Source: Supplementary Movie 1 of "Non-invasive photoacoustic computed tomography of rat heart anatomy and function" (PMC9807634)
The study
The authors use three-dimensional photoacoustic tomography, in which laser pulses make tissue emit ultrasound, to image the hearts of living, isoflurane-anaesthetised rats through the intact chest, and compare healthy, hypertensive and obese animals.

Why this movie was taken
It goes with the basic description of the heart over a cardiac cycle, apparently in a healthy Sprague Dawley rat. It is a single grey-scale front view of the chest; the matching figure labels the heart, brachiocephalic artery, internal thoracic vessels and intercostal vessels, but the movie has no labels. No dye is used: brightness reflects absorption of 1064-nm light by haemoglobin in blood and myoglobin in heart muscle, after filtering that enhances vessels. Data from a 10 s scan (50 pulses per second) were sorted by ECG into 11 phases, about 20 ms apart, phase 1 being at the R wave. The 110 frames are probably this cycle repeated; this is not stated. Voxels are 0.13 mm; no clock or scale bar.

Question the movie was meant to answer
What in the chest changes during the cardiac cycle, where, and how?

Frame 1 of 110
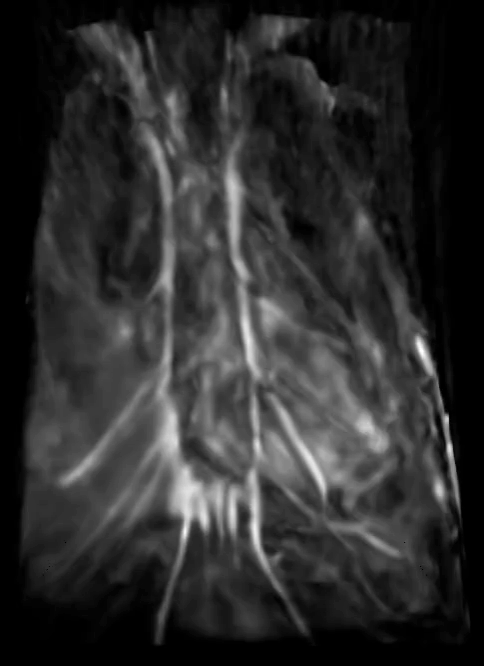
The system is a rat's beating heart inside its intact chest. Blood-filled atria and ventricles lie behind the breastbone, and the ventricles taper obliquely toward the animal's left side. Haemoglobin and myoglobin supply the contrast, so chamber blood and heart muscle both show and are hard to separate in this view. In front of the heart, the paired internal thoracic vessels run down either side of the breastbone as two bright cords, giving off slanting intercostal branches between the ribs. These chest-wall vessels serve as near-fixed landmarks against which heart motion can be judged.

In each beat, electrical activation makes the ventricular muscle shorten and eject blood, then relax and refill. Eleven phases about 20 ms apart imply a cycle of roughly 220 ms, or about 270 beats per minute, plausible for an anaesthetised rat. The movie probes which structures move or change signal with that cycle.

If the loop starts at the R wave, this opening image lies on it or within about one phase after it, so the ventricles should be close to end-diastole: filled, electrically activated and about to contract. The heart appears as a broad, mottled mass reaching from between the thoracic vessels to the left chest, with a brighter patch near its left border, probably ventricular wall or blood. That fits a filled heart, but one frame cannot confirm it.

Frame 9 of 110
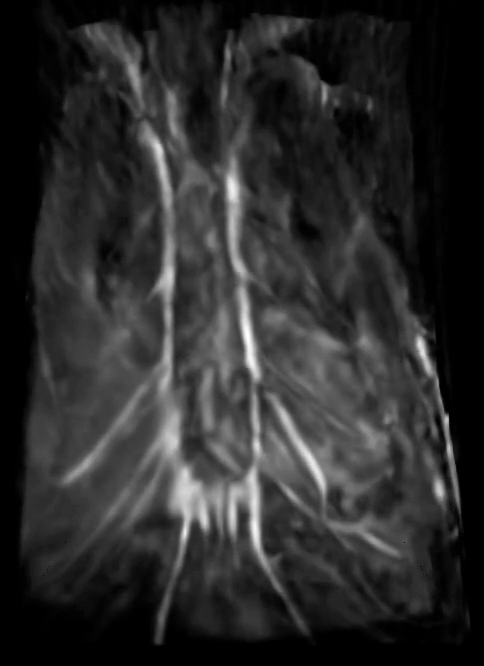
The ventricles appear to finish filling and then begin to empty, while the chest wall stays put. The first three frames are one held image. The ventricular signal then rises to a peak at about frame 5, brightest in the mid-wall and in a wedge beside the left internal thoracic vessel, toward the heart's base. From frame 6 it falls: by frame 9 the wedge has lost nearly half its brightness and the left-border patch has shrunk to a faint smear. The thoracic vessels and large intercostal branches keep their positions and most of their signal, arguing against a general loss of light or a whole-chest shift.

The fading could mean less blood near the front surface after ejection, or heart wall twisting or moving deeper, where less light reaches it; vessel filtering could add to either. The apical outline barely moves, but the basal border of the ventricle starts to slide slightly toward the apex, as a shortening ventricle pulling down its base would do.

Every second frame looks like a blend of its neighbours, so two frames probably make one phase. The fall then comes roughly 50–80 ms into the loop, when a rat ventricle is usually ejecting. On the animal's right, dark tissue headward of a small bright spot already begins to brighten, perhaps an atrium starting to refill.

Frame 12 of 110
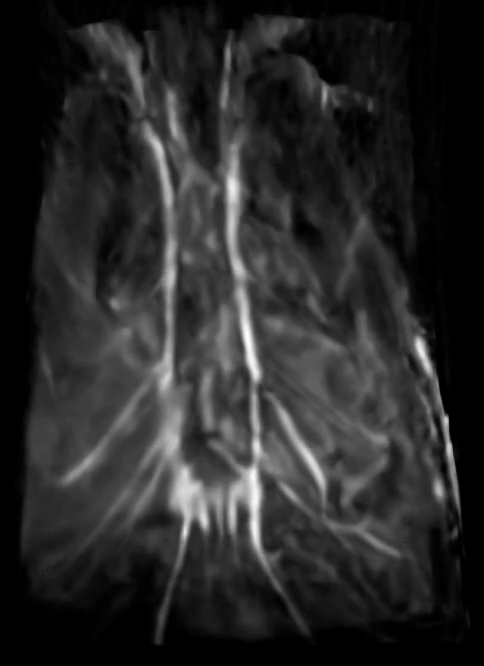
The ventricles keep shortening, and the ventricular region looks more organised as it dims. Its mottled texture behind the left ribs gives way to a smoother, darker area with a rounded dark zone toward the left border, and a darker gap widens a little beside the apex. The basal border continues its slight slide toward the apex while the apex stays nearly in place, as expected when a contracting ventricle draws its base down. Wall moving deeper, so that lung takes its place, twisting or vessel filtering could also darken the region. The dark zone is not necessarily a cavity, since blood absorbs too.

On the animal's right, a small patch lateral to the internal thoracic vessel brightens as the ventricular region fades. It may be right atrium filling while the ventricles contract, though its identity is a guess. The thoracic and intercostal vessels again hold still.

At two frames per phase, frame 12 falls about 110 ms into the loop, plausibly near the end of contraction.

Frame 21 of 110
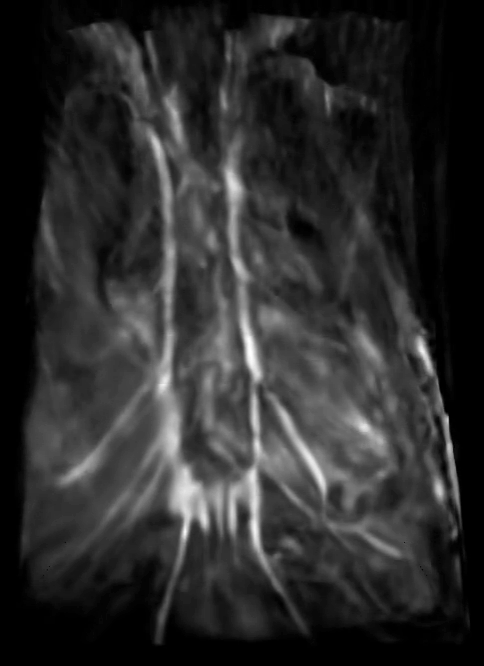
The ventricles appear to leave their dimmed, probably contracted state and expand again, as relaxing muscle would do while they refill. The recovery is uneven: the rounded dark zone near the left border persists through about frame 17, fades over frames 18–19, and by frame 21 is replaced by streaky, brighter tissue. The bright left-border patch returns near the apex, and heart tissue takes back part of the dark gap beside it. The internal thoracic and intercostal vessels keep their positions, so the heart itself is moving, although rotation of the wall toward the surface could add to the brightening.

This return supports a repeat of about 20–22 frames, two per phase, and fits a link between a bright ventricle and a filled one.

The patch on the animal's right broadens as the ventricles recover instead of fading, so it does not simply alternate with them; right atrium remains a guess.

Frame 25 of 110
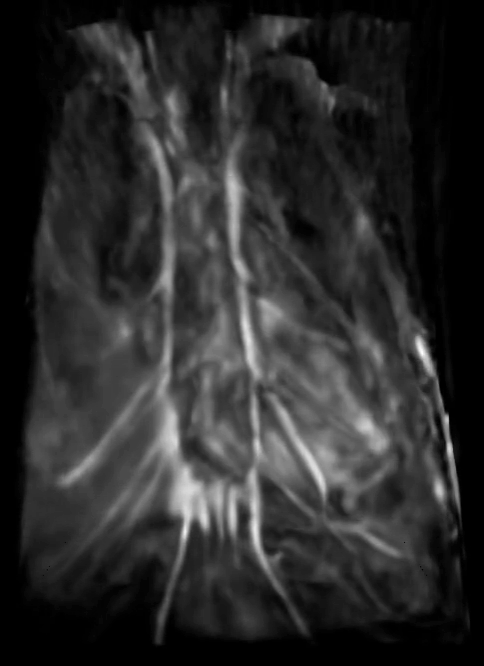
The ventricles approach their fullest state while tissue at both sides of the heart's base gives up signal, as atria would when they empty into the ventricles. The patch on the animal's right shrinks to a small spot, mostly over frames 21–23, and tissue above the left base dims too, leaving a thin oblique line, possibly a chest-wall vessel no longer masked. Meanwhile the wedge beside the left internal thoracic vessel brightens by about a third, still rising at frame 25, and the basal border slides back toward the head. The left-border patch broadens, becomes rounder and shifts slightly toward the apex, consistent with a lengthening ventricle, though rotation could contribute. The dark gap beyond the apex deepens slightly instead of filling, so the apex is not clearly pushing outward.

The right-sided patch peaked late and fades as the ventricles fill, as a right atrium filling through contraction and early relaxation would do. At two frames per phase its collapse straddles the restart of the loop, later than atrial contraction should be if the loop starts exactly at the R wave; rat PR intervals average about 49 ms (PMC13659044).

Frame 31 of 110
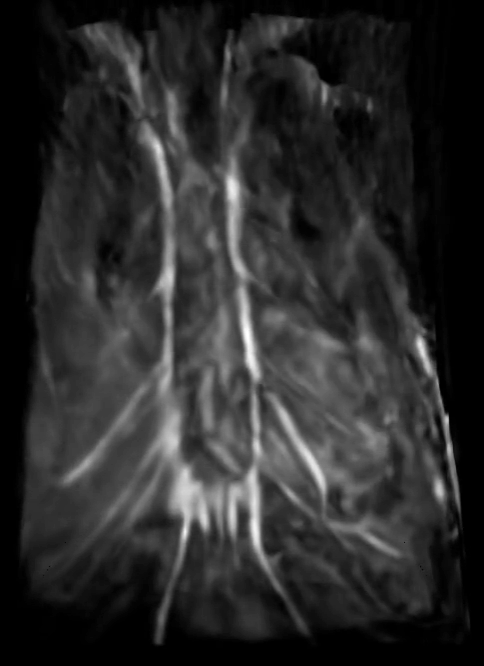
The ventricles top up and then appear to contract and eject: their signal rises to a peak at about frame 27, then falls over frames 28–31. The left-border patch dwindles almost in place to a faint smear, and the wedge beside the left internal thoracic vessel loses nearly half its brightness, while the intercostal branches stay put. The basal border starts back toward the apex by a small step, but most of the bright wall fades without clearly sliding inward, so it may be thickening, twisting or sinking away from the chest surface as blood leaves; the view cannot separate these.

This repeats the fall of frames 5–9 about 22 frames later, strengthening the case for two frames per phase. It falls roughly 40–80 ms into the loop, when a rat ventricle normally ejects.

The right-sided spot dims, but the darker tissue headward of it brightens by about half, so refilling at the base may already be starting. Near the neck, a vessel beside the midline loses its beaded look as a line that is neither brighter nor wider, so this step gives no sign of a great artery distending with ejection.

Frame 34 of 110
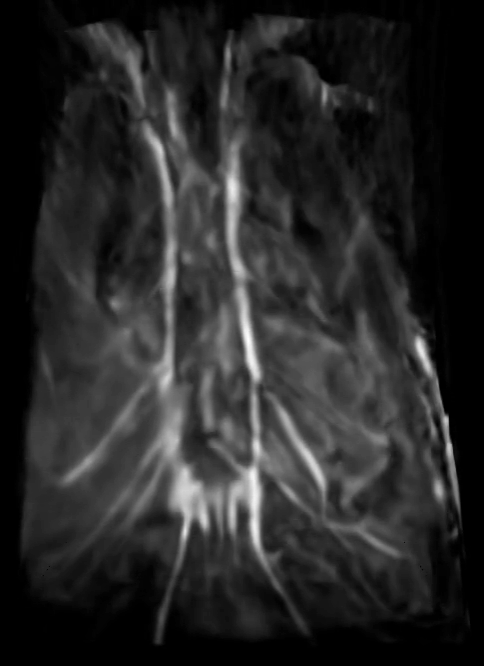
The ventricles appear to approach the end of contraction while tissue on the right side of the heart's base gains signal. Ventricular brightness falls further behind the left ribs, the rounded dark zone near the left border emerges and sharpens by frame 33, and the dark gap beside the apex widens, as expected if shortening muscle draws the wall inward or deeper. The basal border moves slightly further toward the apex. Tissue behind the lower breastbone also darkens, perhaps right ventricle withdrawing from the chest wall.

On the animal's right, a second spot appears headward of the faded one and brightens by about 40 per cent, and tissue between them and the internal thoracic vessel brightens too. Toward the left base, mottled spots become clearer without gaining overall brightness. Atria refilling from the veins while the valves to the ventricles are shut would explain the right-sided gain, though displacement of the base toward the apex could contribute, and the identities remain guesses.

Frame 34 closely matches frame 12, supporting a 22-frame cycle. At two frames per phase it falls about 110 ms into the loop, plausibly near end-systole.

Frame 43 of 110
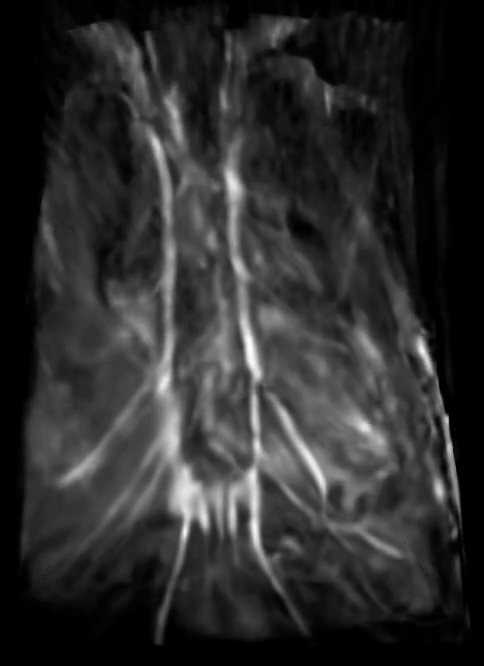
The ventricles probably pass from a lingering contracted state into relaxation and refilling, with most of the recovery late. Through frame 37 the rounded dark zone near the left border persists, even darkening slightly. It breaks up over frames 39–41 as the border near the apex rounds outward and tissue encroaches on the dark gap. By frame 43 streaky, brighter wall and the left-border patch have returned, and tissue behind the lower breastbone partly refills its dark area, perhaps right ventricle. The chest-wall vessels stay put. The rounding border favours real expansion, though untwisting could add brightness.

On the animal's right, the presumed atrial patch broadens while the ventricles recover; an atrium still receiving venous blood as it passes blood onward could do this.

Frame 43 resembles frame 21, supporting the 22-frame repeat. At two frames per phase, recovery falls about 160–200 ms into the loop, later than early filling usually begins after the R wave in a rat. The loop may therefore start somewhat before the true R wave, or brightness may track wall position and orientation as well as volume.

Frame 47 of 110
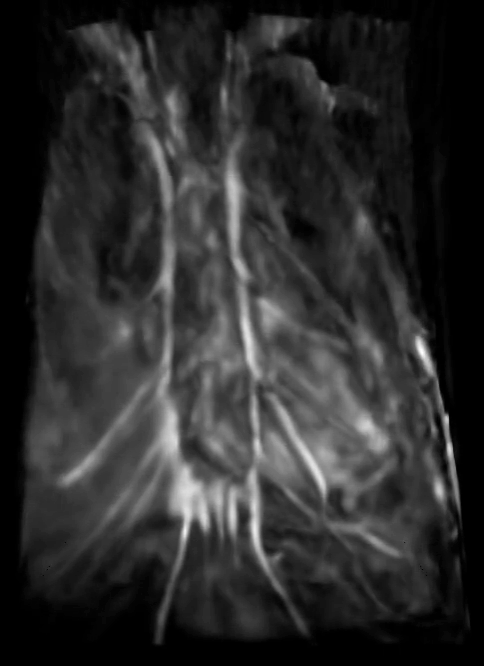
The ventricles appear to approach complete filling as tissue at the heart's base, probably atrial, gives up signal. The presumed right-atrial patch collapses to a small spot, mostly over frames 43–45, while the left-border patch broadens, rounds and shifts slightly toward the apex. Atrial emptying that lengthens the ventricles would explain both, though the base being drawn out of view could also shrink the patch. The dark gap beyond the apex grows again instead of filling, so any lengthening is not matched by tissue advancing past the apical rim.

The right internal thoracic vessel also dims beside this patch, where its large intercostal branch leaves. The vessel does not move, so it was probably overlain by atrial signal rather than losing blood.

Near the neck, the vessel beside the midline dims and breaks into beads by frame 47. If it is the brachiocephalic artery, low pressure before ejection might be expected to narrow it, but it does not narrow, so movement out of the filtered path is the likelier cause.

This closely repeats frames 21–25. Frame 44 looks like a blend of its neighbours, so detail faster than about 20 ms is probably not real.

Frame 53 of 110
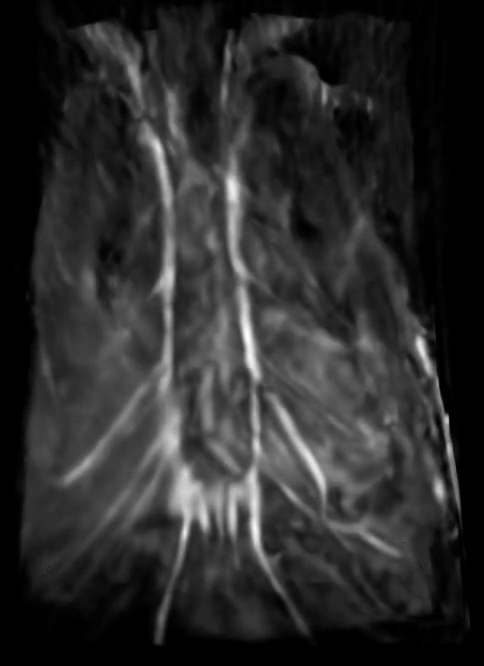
The ventricles appear to reach their peak and then start contracting again and eject. Ventricular signal rises to frame 49, then falls. The left-border patch shrinks nearly in place to a faint smear by frame 53, and the wedge beside the left internal thoracic vessel fades with it, as wall thickening, twisting or sinking deeper could produce. The intercostal branches stay fixed, and the rounded dark zone has not yet formed, so shortening is probably incomplete.

Near the neck, the vessel beside the midline, beaded at frame 47, becomes a smoother line as the ventricles dim. It is neither wider nor brighter than before, so a shift of the vessel in the view explains this better than an artery distending with ejection. The presumed right-atrial spot blurs and dims, while dark tissue headward of it brightens, perhaps the first sign of refilling.

The sequence matches frames 25–31. If the movie loops one ECG-averaged cycle, such matches confirm only the 22-frame repeat, not that separate beats behaved alike.

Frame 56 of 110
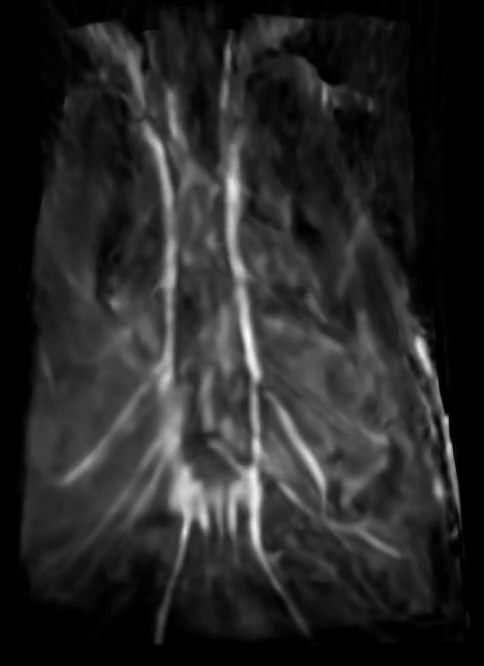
The ventricles probably finish most of their shortening here, while tissue at the right side of the base gains signal. Wall brightness behind the left ribs falls steadily, the rounded dark zone near the left border takes shape by frames 54–55, and the gap beside the apex widens. Behind the lower breastbone, darkness deepens around an oblique streak that thins but stays in place, as if right ventricular wall withdraws behind a fixed chest-wall structure; that identity is a guess.

On the animal's right, a spot sharpens headward of the earlier one and a patch forms between it and the internal thoracic vessel, consistent with atrial refilling behind closed valves or with the base descending. The right internal thoracic vessel brightens with this tissue where its large lower branch leaves, as overlap with atrial signal predicts, although a small branch nearer the head fades.

The midline neck vessel becomes brighter but thinner as ejection proceeds, which is not what distension by arterial pressure would produce; movement or sharper alignment with the filtered path is likelier. Frame 56 matches frames 12 and 34, as a replayed cycle would.

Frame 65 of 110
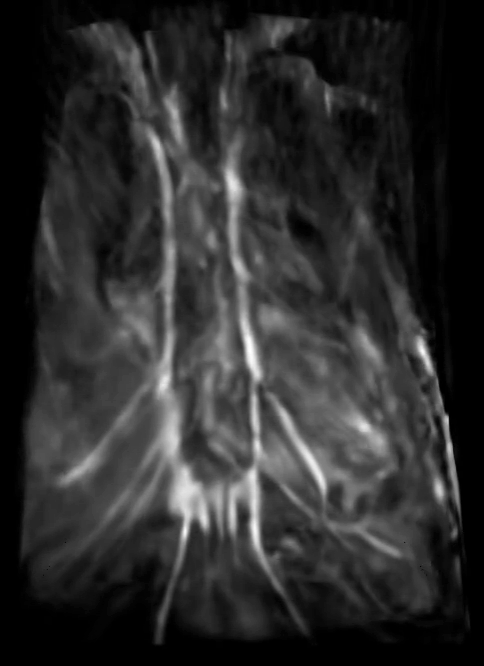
The ventricles probably stay contracted for several frames and then relax and refill, with the recovery running from base to apex along the left border. Through frame 59 the rounded dark zone persists, and by then the border toward the base has begun to brighten. Over frames 61–63 the zone breaks up and the apical border rounds outward. By frame 65 streaky, brighter wall and the left-border patch have returned, and the apical gap has shrunk. Untwisting could move wall toward the chest in this order, so the sequence need not trace incoming blood; the intercostal branches do not move.

The presumed right-atrial patch broadens steadily and is largest at frame 65, probably still filling before its contraction.

At two frames per phase this is about 200 ms, so in earlier cycles the atrial collapse fell around or just after the loop restart. In Sprague–Dawley rats atrial activation precedes ventricular activation by about 49 ms (PMC13659044), so the restart may not be exactly the R wave, or the patch may reflect base motion. Relative to the ventricular peak at frames 27 and 49, however, the collapse came first by some 30–60 ms, the order expected of an atrial push.

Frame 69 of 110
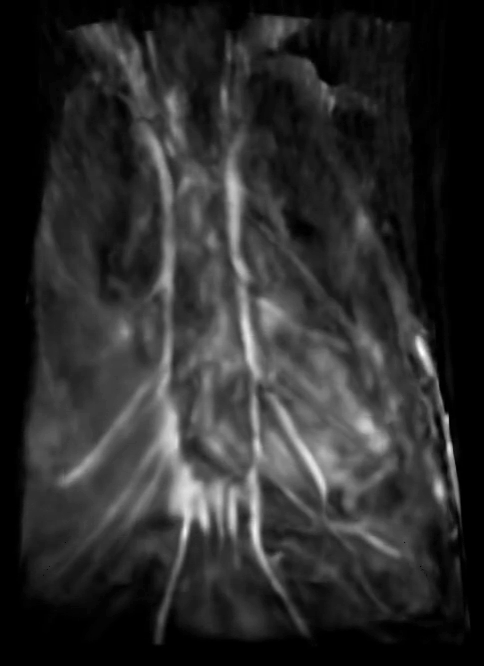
The ventricles appear to take their last filling as tissue at the heart's base, probably atrial, gives up signal. Most of the presumed right-atrial patch is gone by frame 67, leaving a small spot. The left-border patch has broadened by then and becomes more compact and nearer the apex over frames 68–69, while the wall around it goes on brightening. Loss at the base leading gain in the ventricle is the order expected if an atrial push stretches the ventricle, though the whole heart shifting toward the apex could look similar.

The patch beside the left internal thoracic vessel brightens into a wedge by frame 67 and stays. It gains signal with the ventricles and opposite to the atrial patch, so it is more likely ventricle, perhaps right ventricular outflow tract, than atrium. Tissue behind the lower breastbone also fills in around its oblique streak, consistent with right ventricle expanding toward the chest wall.

The right internal thoracic vessel dims again where its large branch leaves, without moving, as the atrial-overlap explanation predicts.

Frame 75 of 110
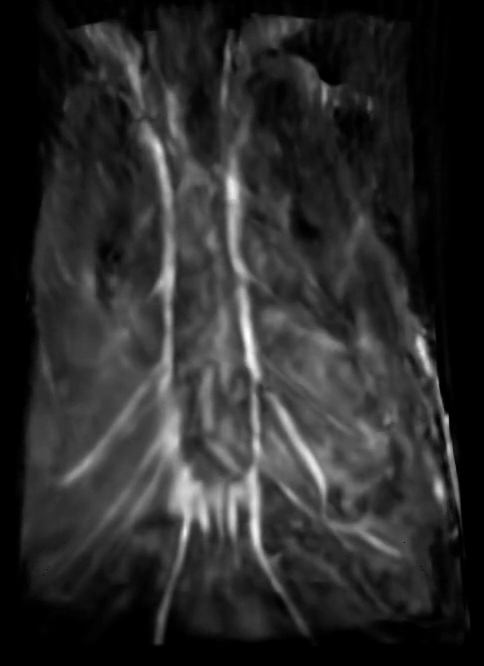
The ventricles appear to pass from full to ejecting. Their signal rises to frame 71, then falls. The wedge beside the left internal thoracic vessel begins fading at about frame 72, while the left-border patch stays bright until about frame 73 before shrinking almost in place to a smear. If the wedge is right ventricular outflow tract, low pulmonary pressure could let it start emptying first. However, a lag of one or two frames is near the timing limit, and wall tilting or sinking deeper could also produce it.

Near the neck, the midline vessel again changes from beaded to smooth as the ventricles dim, without widening or brightening, so it gives no evidence of a distending artery. The presumed right-atrial spot blurs, while dark tissue headward of it brightens, perhaps early refilling.

The thin oblique line toward the left base dims and breaks up while the intercostal branches persist, so my suggestion that it is an unmasked chest-wall vessel looks weaker; it may move with the heart, perhaps as its border.

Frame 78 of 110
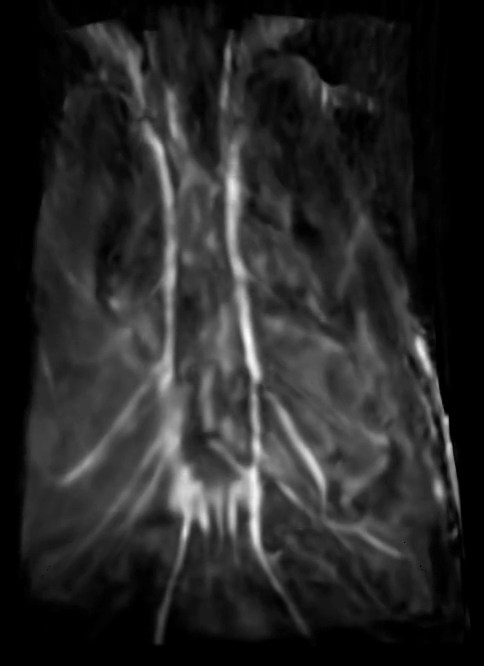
The ventricles are probably completing most of their shortening, and the front of the heart loses signal mainly from within rather than by its border sliding inward. The rounded dark zone near the left border is faint at frame 76 and distinct by frame 78. Nearer the apex, the wall is reduced to a thin curved rim that stays almost where the smear lay. A wall that thickens, twists or sinks deeper explains this better than simple shrinkage. The gap beyond the rim darkens more than it widens here. The one clear displacement is at the other end: the basal border slides slightly toward the nearly stationary apex, as base descent would produce.

Behind the lower breastbone, tissue again darkens around the thinning oblique streak, consistent with right ventricle withdrawing. On the animal's right, a spot headward of the earlier one sharpens by frame 77 and tissue below it gains definition, while a short streak appears toward the left base. Atrial refilling or descent of the base could produce both. The midline neck vessel brightens but thins, unlike an artery being distended.

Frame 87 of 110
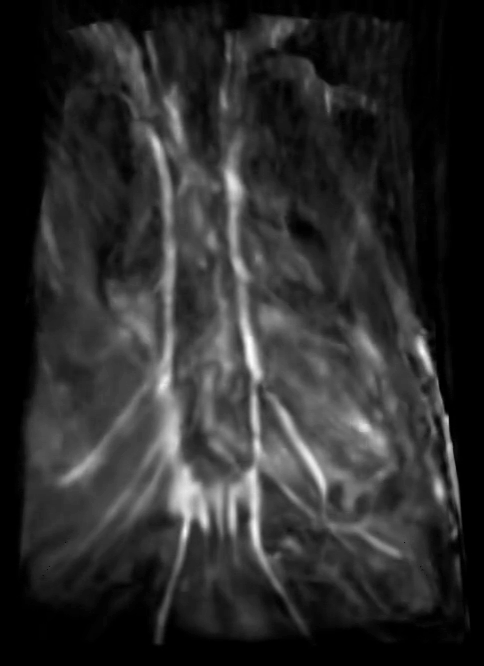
The ventricles probably stay contracted briefly, then relax and refill, with slow reshaping before a late, fast recovery of signal. The rounded dark zone near the left border persists through frame 81 and fades almost in place by frames 83-85, while the sharply bent apical rim opens into a smooth curve. Only between frames 85 and 87 does streaky wall brighten strongly and the left-border patch return. The rim changes shape before brightness recovers, favouring real lengthening or widening of the apex; untwisting that carries wall toward the chest could then supply the late brightening. The dark zone may be a uniform region suppressed by vessel filtering, not an emptied cavity.

Behind the lower breastbone, tissue regains signal around the oblique streak, as right ventricle returning toward the chest might. The presumed right-atrial patch broadens from about frame 83, still growing as the ventricles recover. The midline neck vessel is thinnest at about frames 79–81 and broadens and softens by frame 87. An artery whose pressure is falling should narrow, so this points to movement or altered alignment rather than calibre. The intercostal branches stay put.

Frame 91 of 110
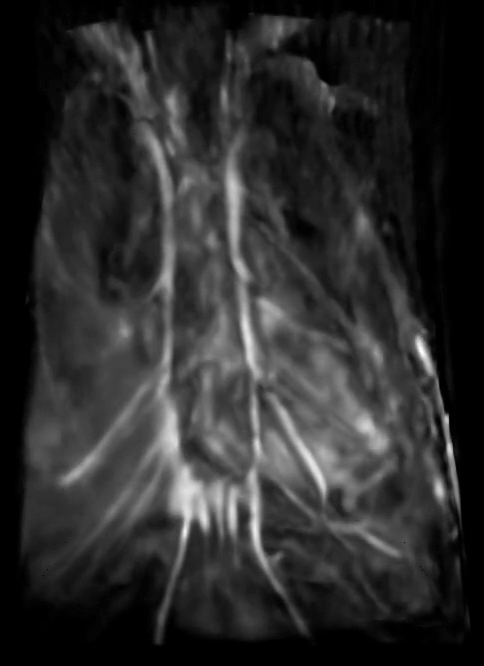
The ventricles appear to take their last filling as the heart's base, probably atrial, gives up signal. The presumed right-atrial patch fades to a small spot mainly over frames 87-89, and mottled tissue toward the left base dims at the same time. The left-border patch broadens, becoming rounder and nearer the apex by frame 91, yet the dark gap beyond the apical rim enlarges, so heart tissue is not advancing into it. The wedge beside the left internal thoracic vessel sharpens too, as a filling right ventricular outflow region might. An atrial push that lengthens the ventricles would explain the order, but so would the whole heart tilting or sliding toward the apex.

The midline neck vessel dims and breaks into beads again without narrowing, so movement is a better explanation than low arterial pressure before ejection.

The right internal thoracic vessel loses about a quarter of its signal beside the fading atrial patch, without moving. The left one, far from that patch, dims only slightly along its lower stretch and brightens along its upper stretch, so overlap with atrial tissue can explain most of the right vessel's change.

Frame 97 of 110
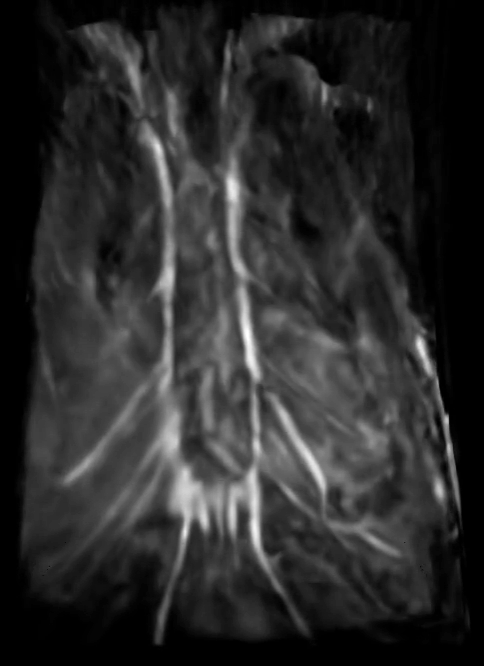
The ventricles appear to pass from full into ejection. Ventricular signal rises to frame 93. The wedge beside the left internal thoracic vessel then fades from frame 94, while the left-border patch stays bright to about frame 95 and dwindles almost in place by frame 97. This repeats the order at frames 72–75, but a replayed average cannot independently confirm that the right ventricular outflow region, if that is the wedge, empties first. Darkness also spreads around the thinning streak behind the lower breastbone, consistent with right ventricle withdrawing.

Near the neck, the midline vessel becomes a smoother line again but no wider or brighter, so it does not show the pulse arriving. Stretches of both internal thoracic vessels brighten by about a tenth or less while holding position. Arterial filling could contribute, though expected diameter changes are smaller than a voxel and overlap with tissue behind or vessel filtering could do the same. The presumed right-atrial spot blurs and dims, while dark tissue headward of it brightens, perhaps the start of refilling.

